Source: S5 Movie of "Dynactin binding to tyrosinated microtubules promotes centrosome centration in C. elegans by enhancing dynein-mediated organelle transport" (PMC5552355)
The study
The authors use genome editing in the nematode C. elegans to alter the microtubule-binding parts of p150 (DNC-1), the largest subunit of dynactin, which is an activator of the motor dynein. They test what these parts do in the one-cell embryo.

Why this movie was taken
It is part of the characterisation of point mutations in the p150 CAP-Gly domain, which binds microtubules and end-binding proteins. G45R corresponds to human G71R, which causes Perry syndrome. Two one-cell embryos in metaphase are shown, labelled wild-type p150 (left) and p150 G45R (right). Both express GFP::p50 (DNC-2), another dynactin subunit, so the signal reports dynactin; in the frames it appears dark on a light background. A single confocal section at the cortex, where microtubule ends arriving from the spindle can be viewed end-on, was taken every 0.2 s (100 frames). Anterior is to the left. The caption gives a 10 µm scale bar; no clock is visible in the frames seen.

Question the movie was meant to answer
How do the distribution and behaviour of dynactin at the cortex compare between wild-type and G45R embryos?

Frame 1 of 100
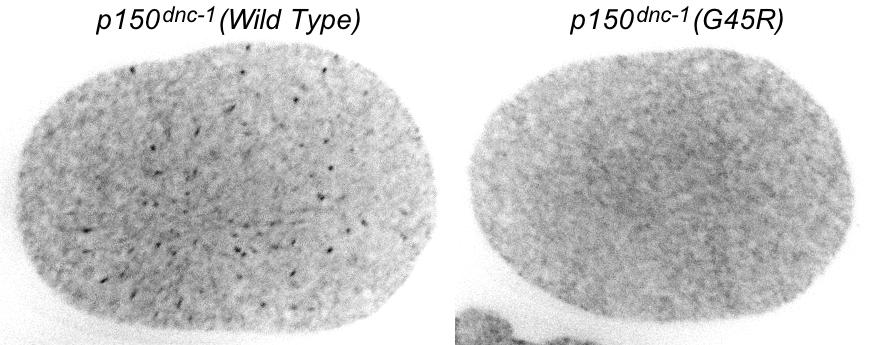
In the metaphase one-cell embryo, each centrosome grows astral microtubules whose plus ends reach the cortex, where anchored dynein can pull on them to position the spindle. Dynactin activates dynein, and the CAP-Gly domain of its p150 subunit binds microtubules and end-binding (EB) proteins. In other animal cells, that contact lets dynactin ride on growing plus ends. The comparison tests whether G45R, equivalent to the Perry syndrome change G71R, disrupts this contact in the embryo; GFP::p50 reports where dynactin is.

In the wild-type embryo, dynactin is already concentrated in dozens of small foci scattered over the cortex, above a diffuse pool. Some are compact and others short streaks, as expected if dynactin coats the last stretch of microtubules that meet the cortex end-on or run obliquely along it. Microtubules are not labelled, so their identity as plus ends is an inference, and a still cannot show whether they move.

The G45R embryo has a comparable diffuse haze but almost no distinct foci. Dynactin is therefore present but hardly clustered, probably because the mutant CAP-Gly cannot hold it on microtubule ends. Fewer microtubules reaching the cortex, or a slightly different focal plane, could look similar. Cortex-anchored dynactin too sparse to form foci could be hidden in the haze.

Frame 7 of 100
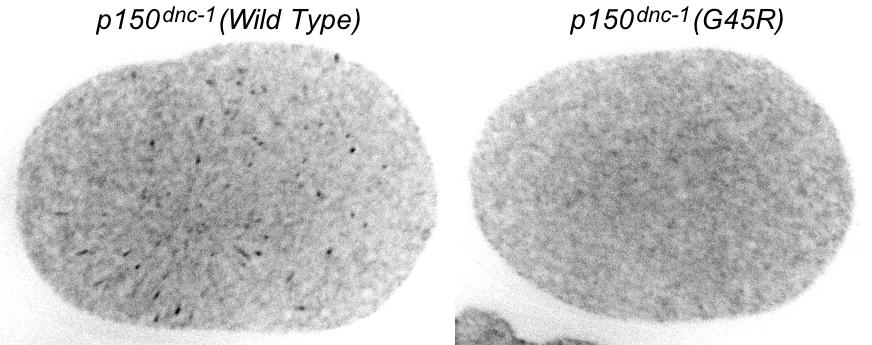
In the wild-type embryo, the population of dynactin foci turns over at the cortex within a few seconds, as expected if each one marks a microtubule end that arrives, lingers and is lost. More than half of the clear foci seen at the start can still be followed a second later; the rest fade, mostly without sliding far, and new ones appear. Near the anterior aster, dynactin now forms short streaks fanning out from a common centre, and a focus toward the embryo's edge creeps outward by less than a micron. This radial layout supports the plus-end reading: dynactin probably rides ends growing away from the centrosome, which then slow or stall where they meet the cortex. Loss could reflect shrinkage, dynactin release or an end leaving the optical section.

The G45R embryo keeps its diffuse dynactin pool but gains no clear foci or radial streaks. Its lack of foci was therefore not a chance moment, which favours lost end-tracking, though fewer microtubule contacts or a different focal plane remain possible.

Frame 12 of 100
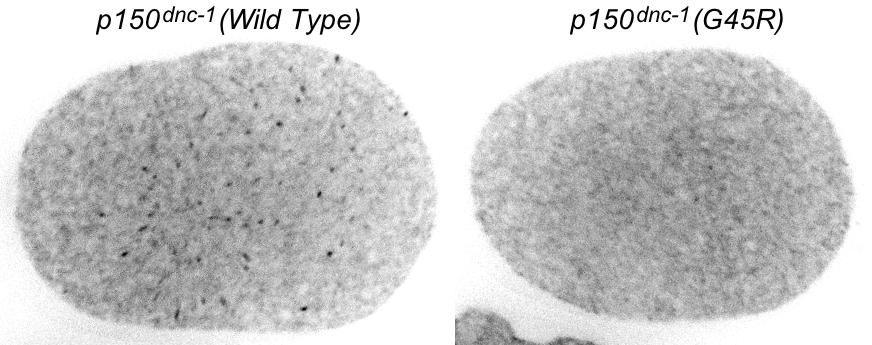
In the wild-type embryo, dynactin keeps cycling through brief cortical contacts, and these differ in lifetime. Near the anterior aster, one focus fades within about 0.6 s and another weakens over roughly a second, while a neighbour stays compact throughout. Several posterior foci also hold their places for the full second. These foci dim without sliding far, which fits a microtubule end pausing against the cortex before dynactin falls off or the end shrinks inward, out of the thin section; the signal cannot tell which.

The fan of streaks seen earlier thins out, and new foci appear in place, including a short row beside the aster. Probably fewer ends now run obliquely along the cortex and more meet it steeply.

In the G45R embryo, dynactin remains diffuse, with no focus that persists or moves; one faint speck is within the noise. Since wild-type ends renew so quickly, this continued absence suggests that new contacts also fail to gather visible dynactin, if microtubules arrive normally.

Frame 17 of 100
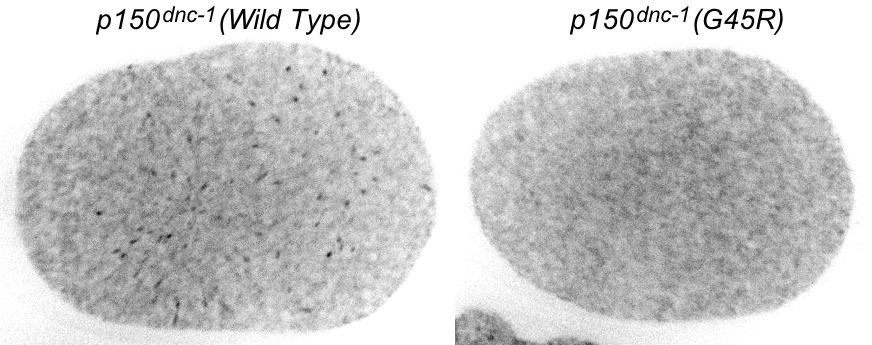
In the wild-type embryo, the anterior aster is delivering a fresh set of dynactin-bearing ends: by the end of this second, short streaks again radiate outward beside it, most clearly as a group on its outer side. The thinning I described earlier was thus a momentary fluctuation, not a lasting shift toward steeper contacts. The short row of foci beside the aster fades piece by piece over about 0.4–0.8 s.

Posterior contacts end at different times. One strong focus stays in place for over half a second and then weakens until it is nearly lost, while a neighbour persists throughout. EB1-marked ends stay at this embryo's cortex for about a second on average (PMC5071606). The brief foci therefore suit individual ends, although longer-lived ones could be slowed ends or dynactin held by cortical dynein.

In the G45R embryo, occasional faint specks come and go without moving or forming a track. Its dynactin stays diffuse even while the wild-type fan is rebuilt, again favouring poor recruitment to ends, but microtubule arrival remains untested.

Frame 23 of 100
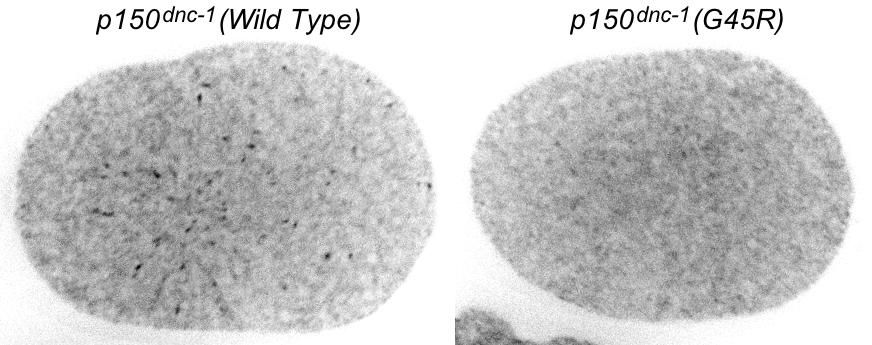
In the wild-type embryo, the anterior aster is now delivering dynactin-bearing ends in nearly every direction. The group on its outer side is joined within 0.4–0.8 s by foci and short streaks toward the anterior end and the opposite flank, all pointing away from one centre. This wheel strengthens the view that dynactin decorates ends growing out from the centrosome.

Individual contacts still end independently. On that flank, one focus already present advances outward by about half a micron as it brightens, a pace close to the 0.73 µm/s known for microtubule growth here (PMC5071606), and is lost within about 0.8 s. A streak farther out arrives meanwhile and condenses into a compact focus that stays nearly in place. A far-anterior focus is joined by a second signal on its radial line, perhaps another end following a similar path. Toward the posterior, several foci disappear, but one remains throughout the 1.2 s, so an end held longer or cortically anchored dynactin are both possible.

In the G45R embryo, dynactin forms no radial array; its mottling reshuffles within a few frames and yields no moving focus. This again favours failed recruitment to ends, although fewer arriving microtubules remain possible.

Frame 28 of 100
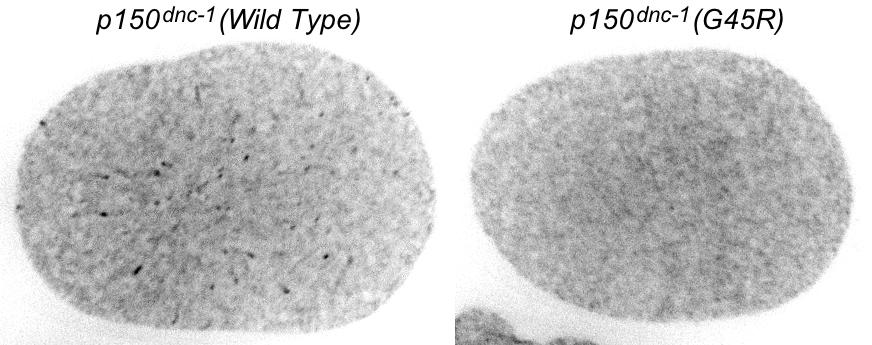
In the wild-type embryo, several dynactin-bearing ends around the anterior aster settle into compact cortical contacts as others are lost. Far anterior, the outer of two signals sharing one radial line fades within about 0.4–0.6 s, while the inner one nearly doubles in strength and holds its place. Because the survivor lies on the aster side, this looks like two ends on one path losing and gaining dynactin separately, rather than one end shedding dynactin from all but its tip. A neighbouring focus on the outer side strengthens while creeping outward by only about half a micron over the full second, and another dims after about 0.6–0.8 s. Dynactin on a nearly stalled end can thus rise as well as fall.

Renewal continues: the opposite-flank foci largely fade, while a new focus appears at the anterior edge at about 0.6 s and strengthens. Posteriorly, one focus intensifies while a long-lived one persists, possibly held by cortical dynein.

The G45R embryo shows no comparable build-up: its dynactin remains diffuse, consistent with poor recruitment to ends, though microtubule contacts remain unseen.

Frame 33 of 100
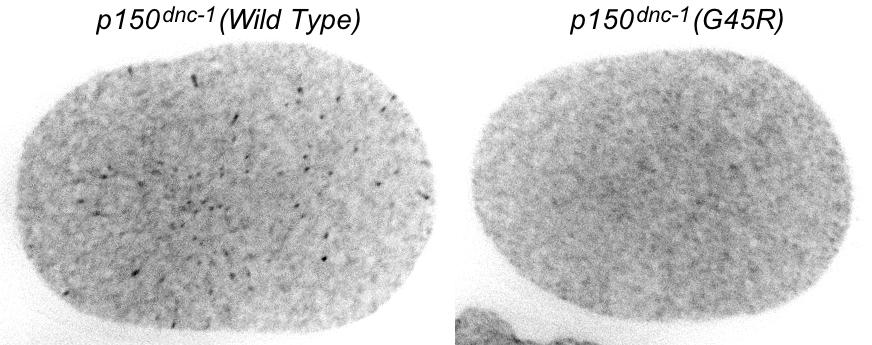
In the wild-type embryo, dynactin-bearing ends now reach the posterior half more often, while anterior contacts turn over. Within about 0.4 s, foci appear on the posterior flank and beside the long-lived posterior focus, and several last to the end of this second. That suggests the posterior aster is also delivering ends, although some may come from the anterior one.

Around the anterior centre, dynactin gathers into many small, compact puncta, while oriented streaks lie farther out. This is the geometry expected if ends directly over the centrosome meet the cortex steeply and distant ones run obliquely. One flank streak strengthens abruptly in the last 0.2–0.4 s, probably as more of a dynactin-coated end enters the section. The strong outer-side focus only creeps outward, whereas the anterior-edge focus is lost after about 0.6 s.

The G45R embryo builds no such puncta in either half; isolated specks do not persist. Dynactin is thus missing from apparent contacts across the visible cortex, though microtubule arrival remains untested.

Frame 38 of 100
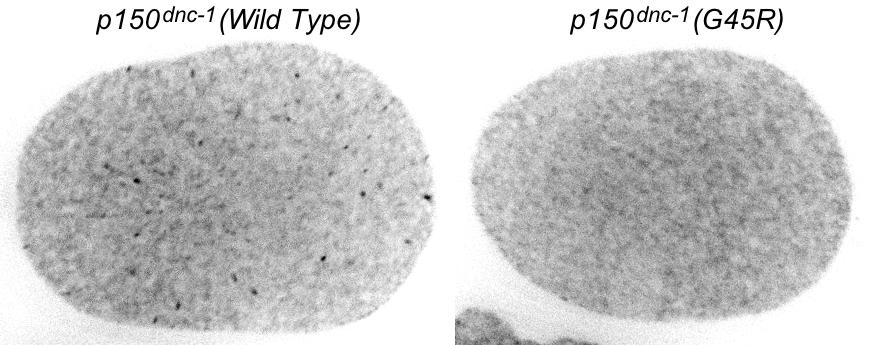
In the wild-type embryo, the anterior aster loses most of its central cortical contacts almost together. The compact dynactin puncta over the centre thin out within about 0.6–0.8 s, while short streaks briefly appear on its anterior side. The steep-contact pattern I described was therefore transient, as expected if dynactin-bearing ends renew about every second. The outer-side focus fades after roughly 0.4 s, and the flank streaks weaken more gradually.

A few ends gain dynactin as others lose it. One anterior focus strengthens by 0.4–0.6 s and then holds its place. At the posterior edge, a streak condenses into a strong focus, probably as an oblique end stalls or tilts against the curved cortex. The long-lived posterior focus persists again, outlasting typical contacts, so cortical anchoring remains plausible.

In the G45R embryo, dynactin stays diffuse. One faint anterior speck may last two frames, too weak to count as a contact, so rare residual binding cannot be excluded.

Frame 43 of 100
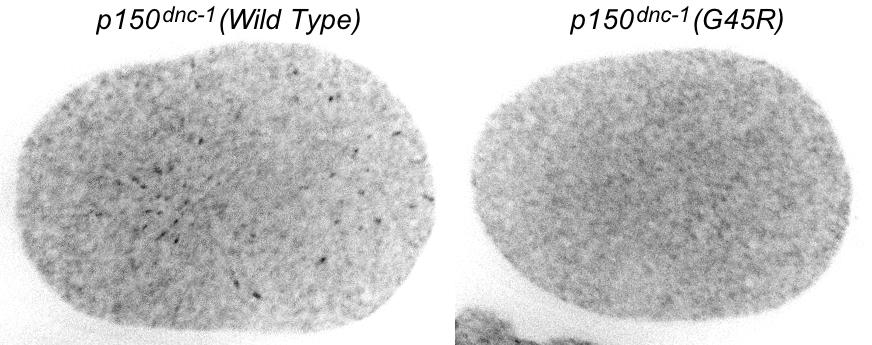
In the wild-type embryo, the anterior aster repopulates its cortex with dynactin-bearing ends within a second of losing most of its central contacts. Short dynactin streaks build up from about 0.4 s, and by the end many surround the centre, with those on its two anterior-facing sides slanting back toward a common origin. Ends are probably reaching the cortex obliquely and in loosely grouped bursts, although slight movement of the aster relative to the section could also synchronise them.

Older contacts follow separate courses. The strong anterior focus dims within 0.2–0.4 s, and the posterior-edge focus weakens over about 0.6 s, so neither was held for long. A flank focus gains dynactin by 0.4 s and creeps slightly outward, as a growing end might, while a new posterior focus appears and strengthens. The long-lived posterior focus remains, still compatible with cortical anchoring.

The G45R embryo shows no matching burst: its diffuse dynactin only fluctuates between frames, again consistent with poor recruitment to ends.

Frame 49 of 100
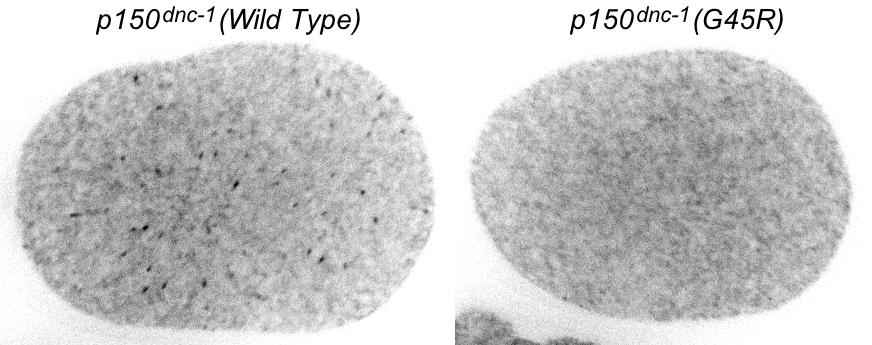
In the wild-type embryo, the anterior aster's burst disperses: the dense group of dynactin streaks over its centre thins out, while contacts appear farther away in several directions. From about 0.6 s, dynactin marks a far-anterior streak pointing back toward the aster, a strengthening focus near one flank and several foci toward the other. These sites lie many microns from the centre, too far for the earlier ends to have grown there in 1.2 s at the roughly micron-per-second rates known in this embryo. They are more likely different microtubules reaching the section than one advancing wave.

Contacts still end separately. One strong anterior focus forms within 0.4 s, then weakens after about 0.8 s, and the outward-creeping flank focus is lost by the end. A streak toward midcell strengthens in place from 0.8 s. Posteriorly, one focus lasts throughout and another gains dynactin.

The G45R embryo forms no lasting contacts, near or far from its presumed asters, so its dynactin remains diffuse.

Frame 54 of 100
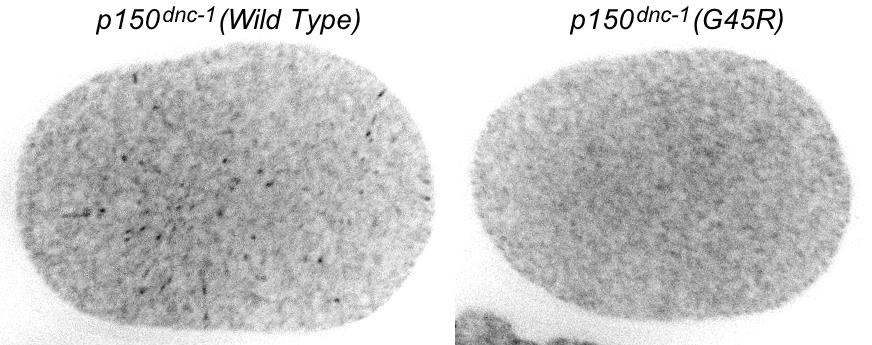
In the wild-type embryo, dynactin-bearing ends keep exchanging, and some now seem to reach the cortex along shared radial paths. The far-anterior streak persists, and within about 0.8 s a compact focus appears behind it, on its aster side, and remains. On one flank, a strong focus fades while dynactin appears farther out on the same radial line within 0.4 s. That gap of a few microns is too wide for one end to have grown across, so a second end, or more of a coated microtubule entering the section, is likelier.

The streak toward midcell that had strengthened fades over roughly 0.6–0.8 s as weaker neighbours appear posterior to it. Dynactin also gathers into a streak and focus near the posterior edge in the last 0.4 s. One posterior focus again persists while its neighbour is lost, so anchoring remains possible.

The G45R embryo develops no such aligned contacts. One faint internal speck appears by 0.2 s and stays at one site for the rest of the second. It is only just above the background mottling, so rare residual binding is possible; other specks vanish between frames.

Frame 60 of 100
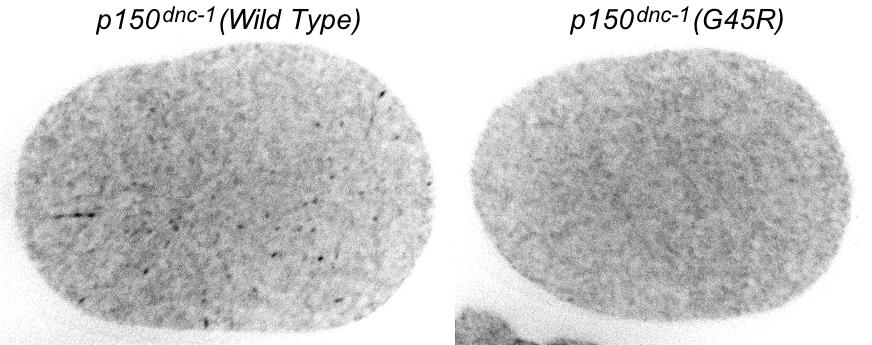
In the wild-type embryo, the far-anterior site gives the clearest sign so far of dynactin travelling on growing ends. The streak and the focus behind it both advance outward by roughly a micron in 1.2 s, taking the embryo as just under 50 µm long, as dynactin fills in between them from about 0.4–0.6 s into a beaded row. That pace, about 0.8 µm/s, is close to the 0.73 µm/s measured for microtubule growth here (PMC5071606), so several ends probably follow one radial path, perhaps a bundle. A whole microtubule sliding outward would look similar.

Elsewhere contacts turn over. Two foci appear on one anterior flank by 0.4 s and are largely lost by the end, and the central streaks thin to a few puncta. Near the posterior edge, the inner focus fades while the outer one holds; the long-lived posterior focus persists, and another gains dynactin nearby.

In the G45R embryo, dynactin forms no outward-moving row; the faint internal speck fades into the haze within about 0.6 s without having moved. This supports impaired end-tracking, if microtubules grow normally.

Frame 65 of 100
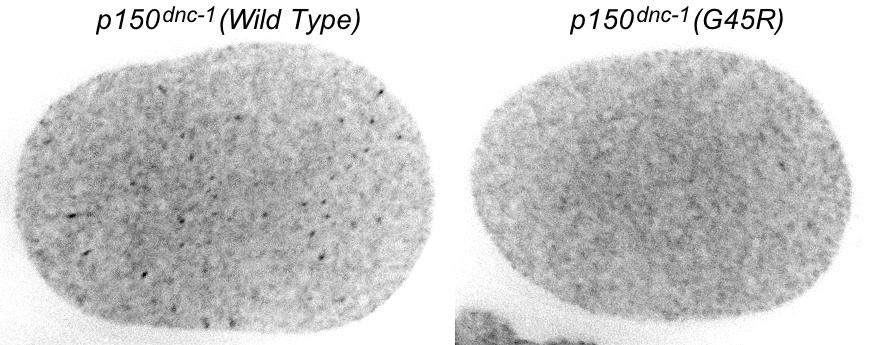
In the wild-type embryo, the far-anterior row of dynactin breaks down one contact at a time, supporting several ends on a shared path rather than one sliding microtubule. The row's outer tail fades by about 0.4 s; the inner focus then weakens, while the focus between them creeps outward by under a micron and remains. Dynactin on neighbouring ends is thus apparently gained and lost independently, though tilt out of the section could contribute.

Closer to the anterior aster, streaks give way to scattered compact puncta, one of which becomes strong, as if more ends now meet the cortex steeply. A radial streak appears on one flank by 0.4 s and fades by the end, whereas another nearer the anterior end persists. Posteriorly, new foci strengthen from about 0.4–0.6 s as older ones vanish, and the long-lived focus still holds its place.

The G45R embryo's dynactin stays diffuse; a faint posterior speck in the last frame has no track behind it.

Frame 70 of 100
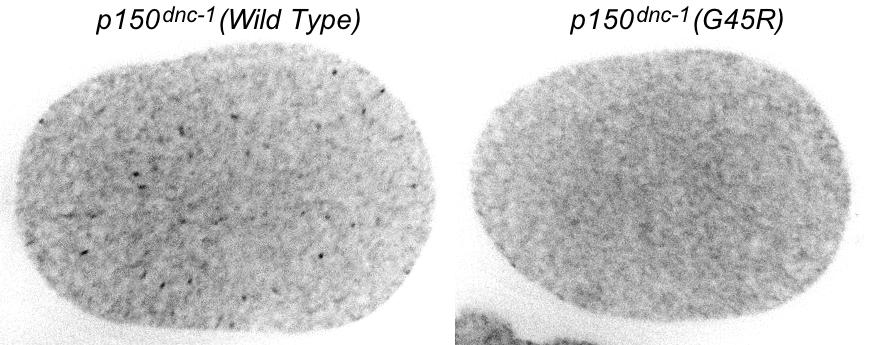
In the wild-type embryo, dynactin's contacts ahead of the anterior aster run down while new ones form nearer its centre. The last streak of the far-anterior row weakens nearly in place over the whole second to about half its strength. This looks more like dynactin loss, or the end leaving the section, than further outward growth. A weaker focus builds behind it on the same radial line from about 0.4 s, so that path stays in use, and an anterior-flank neighbour persists. One strong central focus weakens after about 0.8 s, while dynactin builds from about 0.4 s at another site, ending as two close foci, probably separate ends.

Posteriorly, most of a cluster disperses within 0.4 s, yet the long-lived focus and one at the posterior edge stay put throughout. A flank focus strengthens by 0.8 s. Such different lifetimes side by side keep cortical anchoring possible for the stable minority.

In the G45R embryo, the posterior speck is gone within 0.2 s. A few faint specks hold position for about two frames, and one at the anterior edge may recur, so weak residual binding remains possible, but no wild-type-like contact forms.

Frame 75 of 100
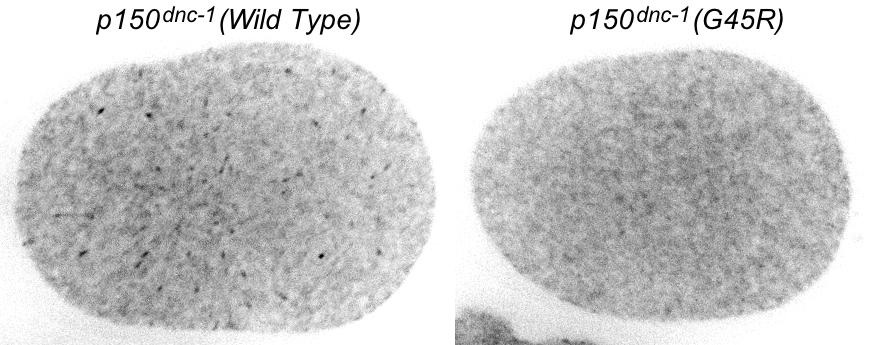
In the wild-type embryo, the anterior aster rebuilds its fan of dynactin-bearing ends. From about 0.6–0.8 s, short streaks multiply around its centre, including toward midcell, again mostly pointing away from one origin, so end arrival still fluctuates on a scale of a second or so.

Individual contacts follow their own schedules. Of the two central foci, one fades over about 0.6 s and the other drops to a weak trace. The focus left on the far-anterior path gains dynactin by 0.2–0.4 s, holds its place and then dims by about a third in the last 0.2 s, so dynactin on a nearly stalled end can fall without the contact being lost. Its outer-flank neighbour persists throughout. On the opposite flank, one focus appears by 0.4 s and another, several microns away, by 0.8 s, probably separate ends. The posterior-edge focus weakens early, which argues against stable anchoring there, but the long-lived posterior focus remains.

In the G45R embryo, an anterior-edge speck lingers about 0.2–0.4 s before fading, leaving weak residual binding possible. Otherwise its dynactin only reshuffles as faint mottling.

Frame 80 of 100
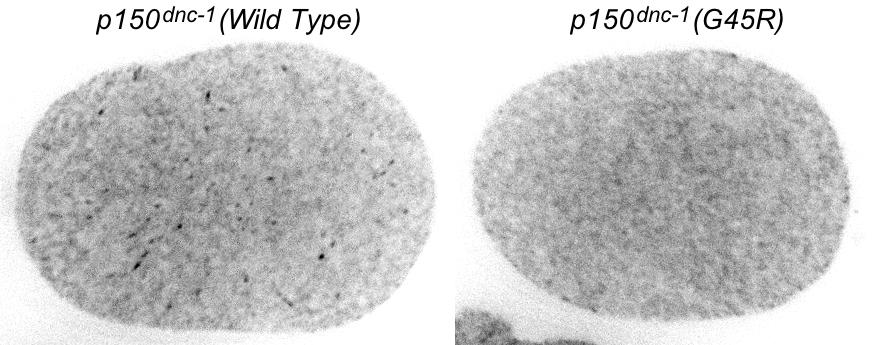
In the wild-type embryo, a posterior-side streak adds evidence that dynactin travels with growing ends. It lengthens by about 0.6 s and shifts outward by just under a micron over the second, close to known microtubule growth rates, although a sliding or tilting microtubule could look similar.

Other ends load dynactin as they slow or stall. On one anterior flank, a contact sharpens within 0.2–0.4 s and strengthens while creeping outward by about half a micron, with weaker foci aligned behind it, while an earlier neighbour fades over about 0.4–0.8 s. Across the aster, paired foci persist almost without moving; one focus nearby is strong for only about 0.6 s, and another appears nearer the centre by 0.8 s. Posteriorly, the long-lived focus remains, possibly anchored, and a new contact holds position from 0.4 s.

The G45R embryo still forms no fan. One small posterior-side edge mark sharpens in the last 0.2–0.4 s, so rare residual cortical dynactin is possible, but most remains diffuse.

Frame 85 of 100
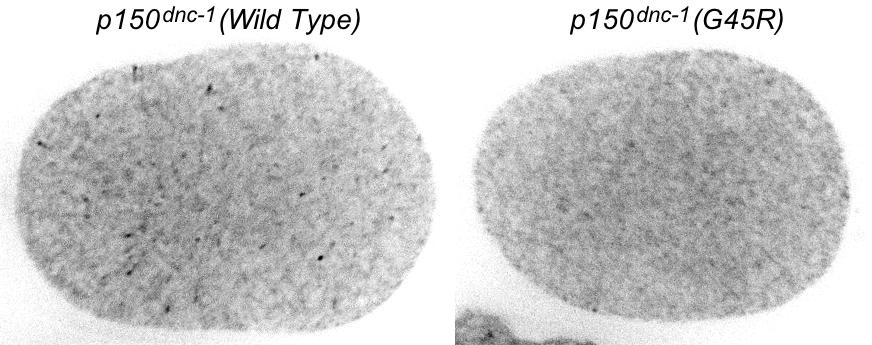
In the wild-type embryo, dynactin advances with some ends while loading onto others that stay in place. On one anterior flank, the focus that was creeping outward moves a further 0.8 µm or so over the second, compatible with microtubule growth; across the aster, a streak also shifts outward but dims, as a neighbour strengthens in place. A far-anterior contact strengthens by the end. From about 0.2–0.6 s, streaks gather near the posterior end and then thin out, probably a brief burst from the posterior aster. Toward midcell, a new focus builds from about 0.6 s. The long-lived posterior focus remains, possibly anchored.

In the G45R embryo, one weak internal focus appears by 0.4 s and holds its place to the end, about 0.6 s, and an edge mark also persists. Like the faint internal speck seen earlier, this makes rare residual cortical or microtubule-end binding plausible. Its dynactin nevertheless remains overwhelmingly diffuse, with no moving contacts or fan.

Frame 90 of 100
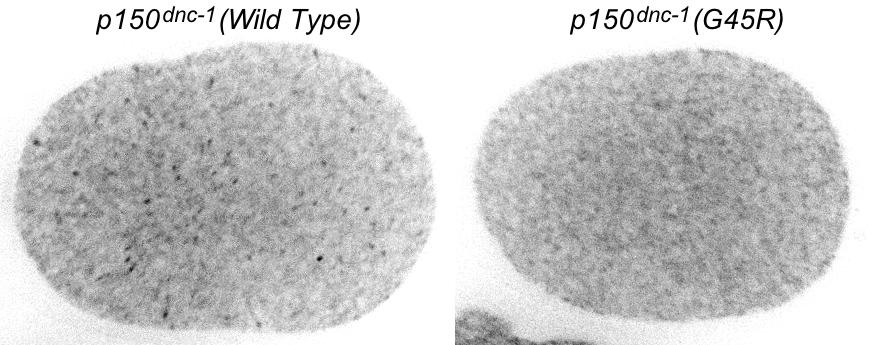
In the wild-type embryo, the anterior aster adds cortical contacts on several sides while others run down. From about 0.4 s, compact dynactin puncta multiply near its centre, toward one flank and toward midcell, and one strong focus just anterior of the centre holds its place to the end. Ends are probably meeting the cortex steeply again. On one flank, dynactin in a compact focus spreads into a short streak that reaches farther outward by 0.4–0.6 s, then fades, as if a growing end tilts or releases dynactin. The far-anterior and opposite-flank contacts creep outward by only about half a micron, slower than free microtubule growth, so they have probably nearly stalled. The posterior-side focus toward midcell weakens, but the long-lived posterior focus remains, possibly anchored.

In the G45R embryo, the weak internal focus stays in place until about 0.8 s and then sinks into the haze, while the edge marks fade sooner. Its total life of about 1.6–1.8 s favours rare residual binding over pure noise, at a microtubule end or the cortex. Dynactin otherwise remains diffuse.

